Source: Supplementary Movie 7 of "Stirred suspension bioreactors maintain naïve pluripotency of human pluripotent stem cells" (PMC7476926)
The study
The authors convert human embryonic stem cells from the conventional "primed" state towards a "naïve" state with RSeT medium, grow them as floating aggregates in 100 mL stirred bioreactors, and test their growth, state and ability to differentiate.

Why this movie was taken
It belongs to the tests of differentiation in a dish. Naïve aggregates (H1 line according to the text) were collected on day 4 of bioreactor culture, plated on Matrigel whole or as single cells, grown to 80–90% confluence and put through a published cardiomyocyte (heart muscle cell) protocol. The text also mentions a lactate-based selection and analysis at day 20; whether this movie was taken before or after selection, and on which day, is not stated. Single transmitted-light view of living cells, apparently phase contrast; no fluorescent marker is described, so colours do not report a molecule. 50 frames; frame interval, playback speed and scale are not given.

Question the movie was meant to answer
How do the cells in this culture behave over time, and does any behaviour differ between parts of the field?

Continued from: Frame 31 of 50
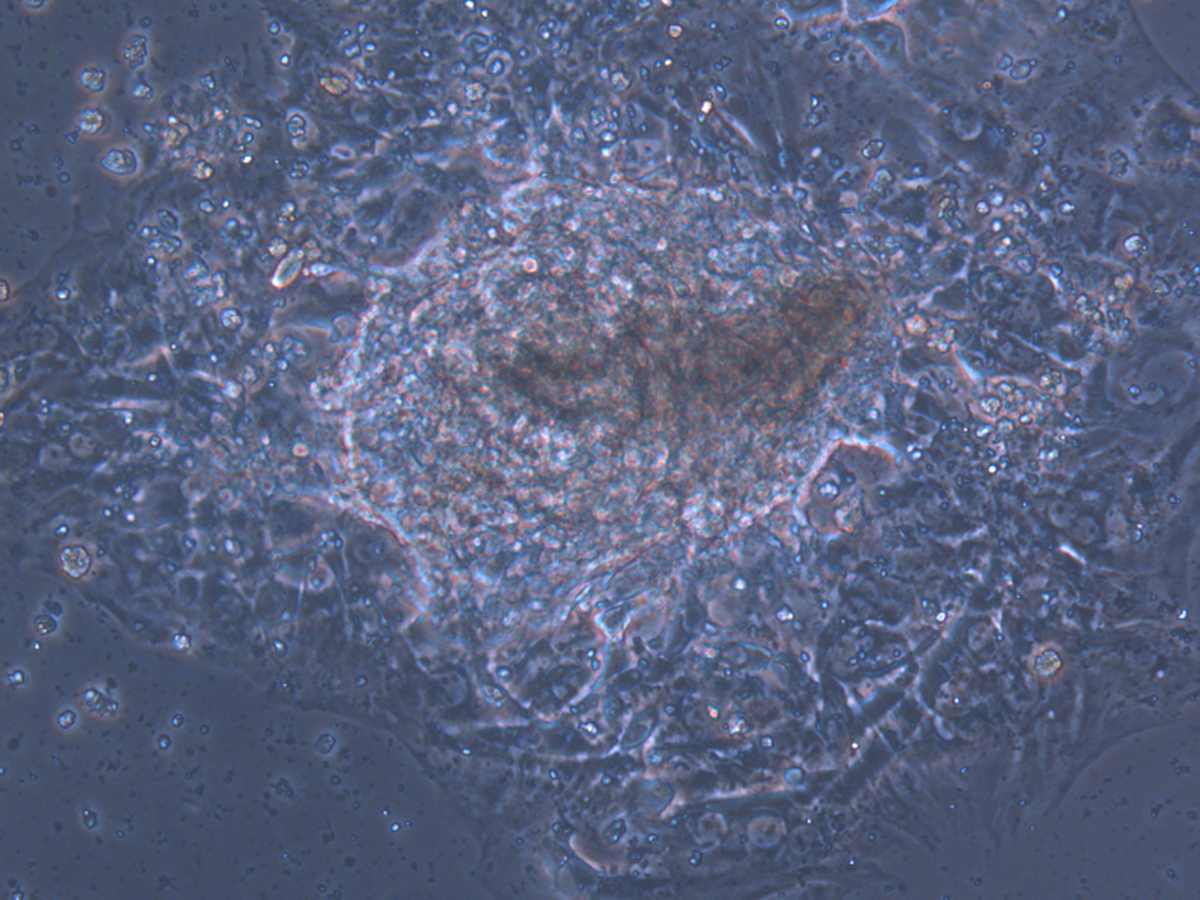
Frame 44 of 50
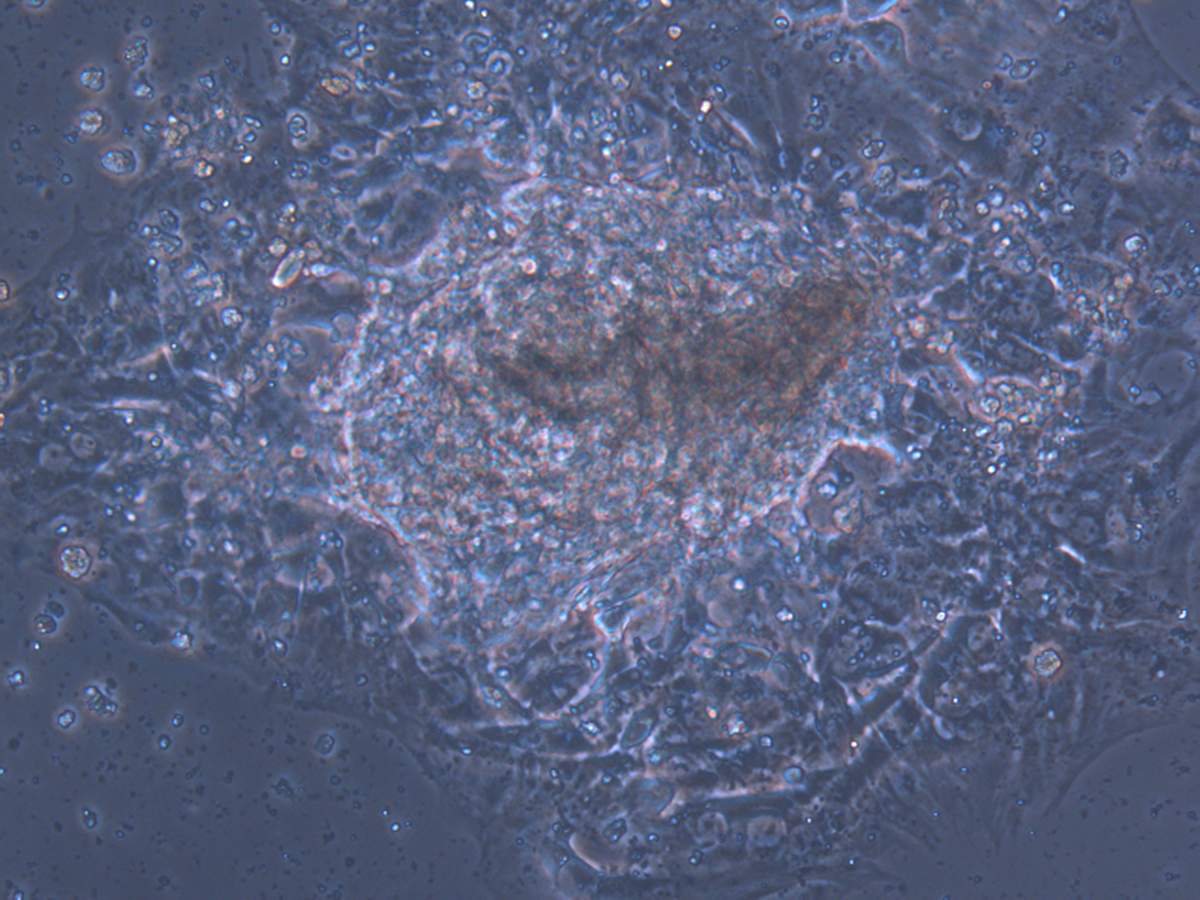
The mound is still beating and has kept the same resting form. Three contractions fall in this interval: one begins late in frame 33 and is half relaxed in frame 34, one spans frames 38 and 39, and one peaks in frame 43. Each draws the interior, the rim, the elongated refractile cell and the attached sheet inward. By the current frame most of the mound has recovered all but a tenth to a quarter of its displacement, while part of the sheet between mound and lamellae is still mostly displaced, so relaxation again runs from mound to sheet.

The beats come progressively earlier within the frame grid, until one arrives a frame sooner than an exact five-frame rhythm counted from the first twitch would predict. A steady interval slightly under five frames explains this, and also why some beats look weak or last two frames: the tissue is caught while shortening or relaxing instead of at its peak. True variation in beat strength is not needed, though faster beats could still be missed.

The similar full displacement from beat to beat suggests that calcium clearance and excitability recover adequately between contractions. The mound shows no remodelling or detachment, the sheet shows no rhythm of its own, and the clump beside the flank continues its slow outward creep.

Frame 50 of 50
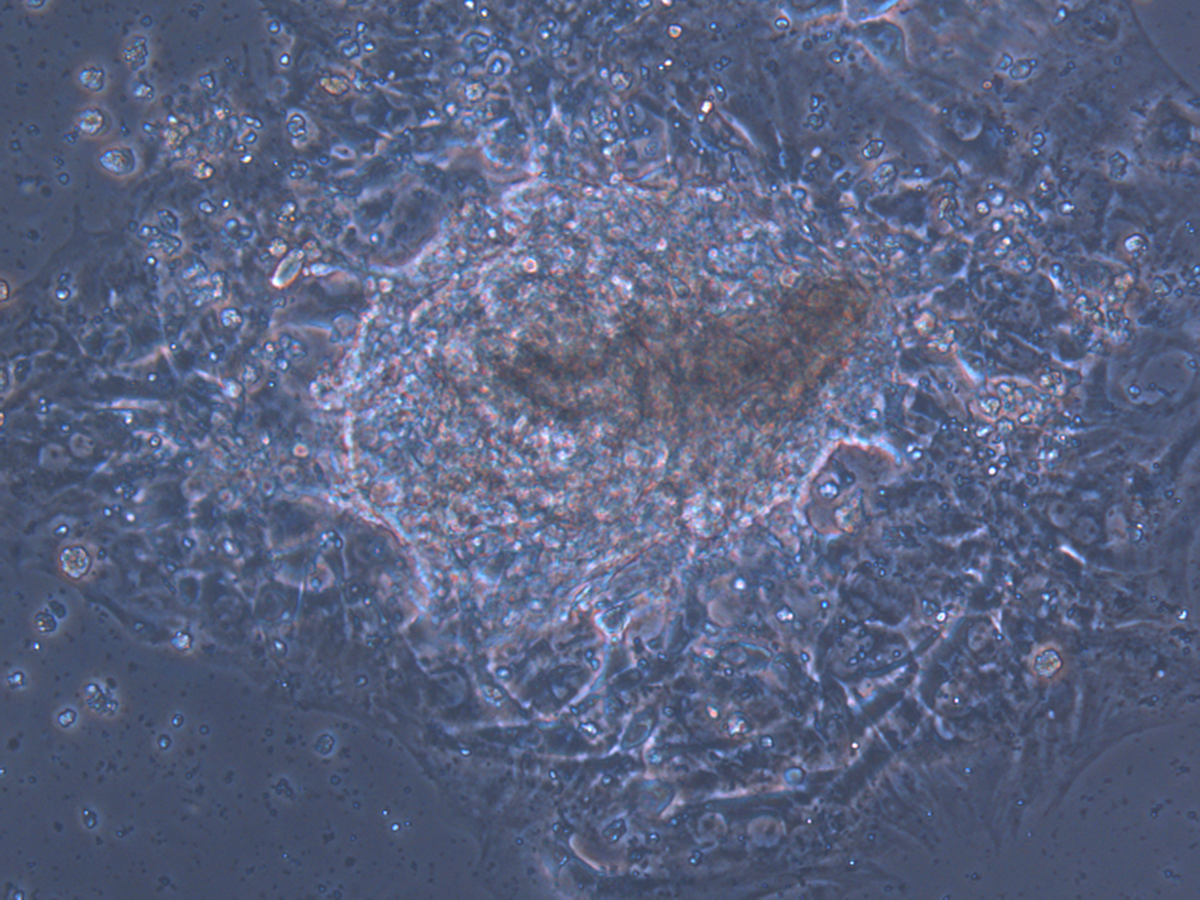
The mound finishes its previous recoil, beats once more at frame 48 and ends the movie relaxed. After rest through frame 47, its packed interior shifts for one frame: the core's lower border sharpens and the bright cells beneath it lose their resting arrangement. The rim, the elongated refractile cell and much of the spread sheet are pulled inward as in the first beat, by almost the same distances. One frame later the mound has nearly recovered, with part of the sheet again lagging.

This twitch comes five frames after the previous one. From the first twitch to this one, nine intervals average 4.9 frames. A fairly steady spontaneous pacemaker is therefore likely, with gap-junction coupling making the interior contract together, although faster beats could escape this sampling.

Behaviour clearly differs across the culture: the mound contracts, a wide surrounding sheet is drawn towards it and released later, and the bare margin and broad lamellae stay still. Cardiomyocytes are thus probably concentrated in the mound. The sheet's in-step, inward motion is most simply passive, but a patch near the lamellae moves more than the cells between it and the mound, so some contractile cells may lie outside. Beating supports cardiomyocyte identity, but says nothing about purity or subtype.

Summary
The compact mound behaves as one coupled contractile unit that rhythmically pulls on the spread cell sheet around it. It shortens, relaxes almost completely within about a frame, and rests for roughly three frames. It beats ten times, at about frames 4, 9, 14, 19, 24, 29, 34, 38, 43 and 48: nine intervals averaging 4.9 frames. In cardiomyocytes, spontaneous depolarisation releases calcium, calcium lets myosin pull on actin, and gap junctions spread excitation. That mechanism probably operates here, but none of it was imaged. Each beat draws one flank of the mound in by about 2% of the mound's width, and moves the rim and much of the sheet inward by up to about 1%. Movement fades to nothing at the bare margin and its broad lamellae. The sheet starts moving slightly after the mound and relaxes later. The mound returns to the same resting shape through frame 50, so its adhesions withstand the repeated load. Beside it, one rounded clump and a neighbouring cell margin move steadily outward.

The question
Partly answered. The culture contains spontaneously and rhythmically contracting tissue, and its behaviour differs by region: the mound contracts first and most strongly, the sheet is drawn towards it in the same rhythm and lets go later, and the outermost margin is still. No part of the sheet beats to a rhythm of its own. Frames 4, 9, 43 and 48 compared with resting frames 3, 8, 42 and 47 show the movement, and partly relaxed frames 29, 34 and 44 show the lag. Beating strongly suggests functional cardiomyocytes in the mound, though not their purity, subtype or maturity. Sheet cells could be non-muscle cells tugged passively, or include some muscle. Beats per minute cannot be given without the frame interval, and undersampling could hide a faster rate. There is no control or comparison culture here.

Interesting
1. A rounded clump beside the mound moves away from it from the first frame, at a nearly constant speed until about frame 16 and then several times more slowly, covering about 4–5% of the mound's width in all, while the clear patch next to it widens. It moves before the first recorded beat and does not step with each beat, so single contractions do not explain it. Retraction of a detached margin, crawling, or drift of a loose clump remain possible. Blebbistatin, adhesion imaging and a known frame interval would separate these.

2. One interval is four frames and the others five, and apparent beat strength varies. A single steady period of about 4.9 frames, caught at gradually changing phases, accounts for both: all frames fall on one contraction–relaxation curve. No rhythm or strength variability is needed, although small variations would be hidden and aliasing of a faster rhythm is not excluded. Fast video with calcium imaging would decide.

3. Relaxation passes from the mound outward, with sheet cells still displaced when the mound has largely recovered. Passive viscoelastic recoil is the simplest cause; later excitation of some sheet cells is the alternative, and a patch near the lamellae that moves more than the cells between it and the mound keeps that open. In human cardiomyocyte sheets relaxation also spreads from the centre, and motion order need not follow electrical order (PMC7511828). Troponin T and connexin 43 staining, with calcium imaging, would show whether muscle lies outside the mound.

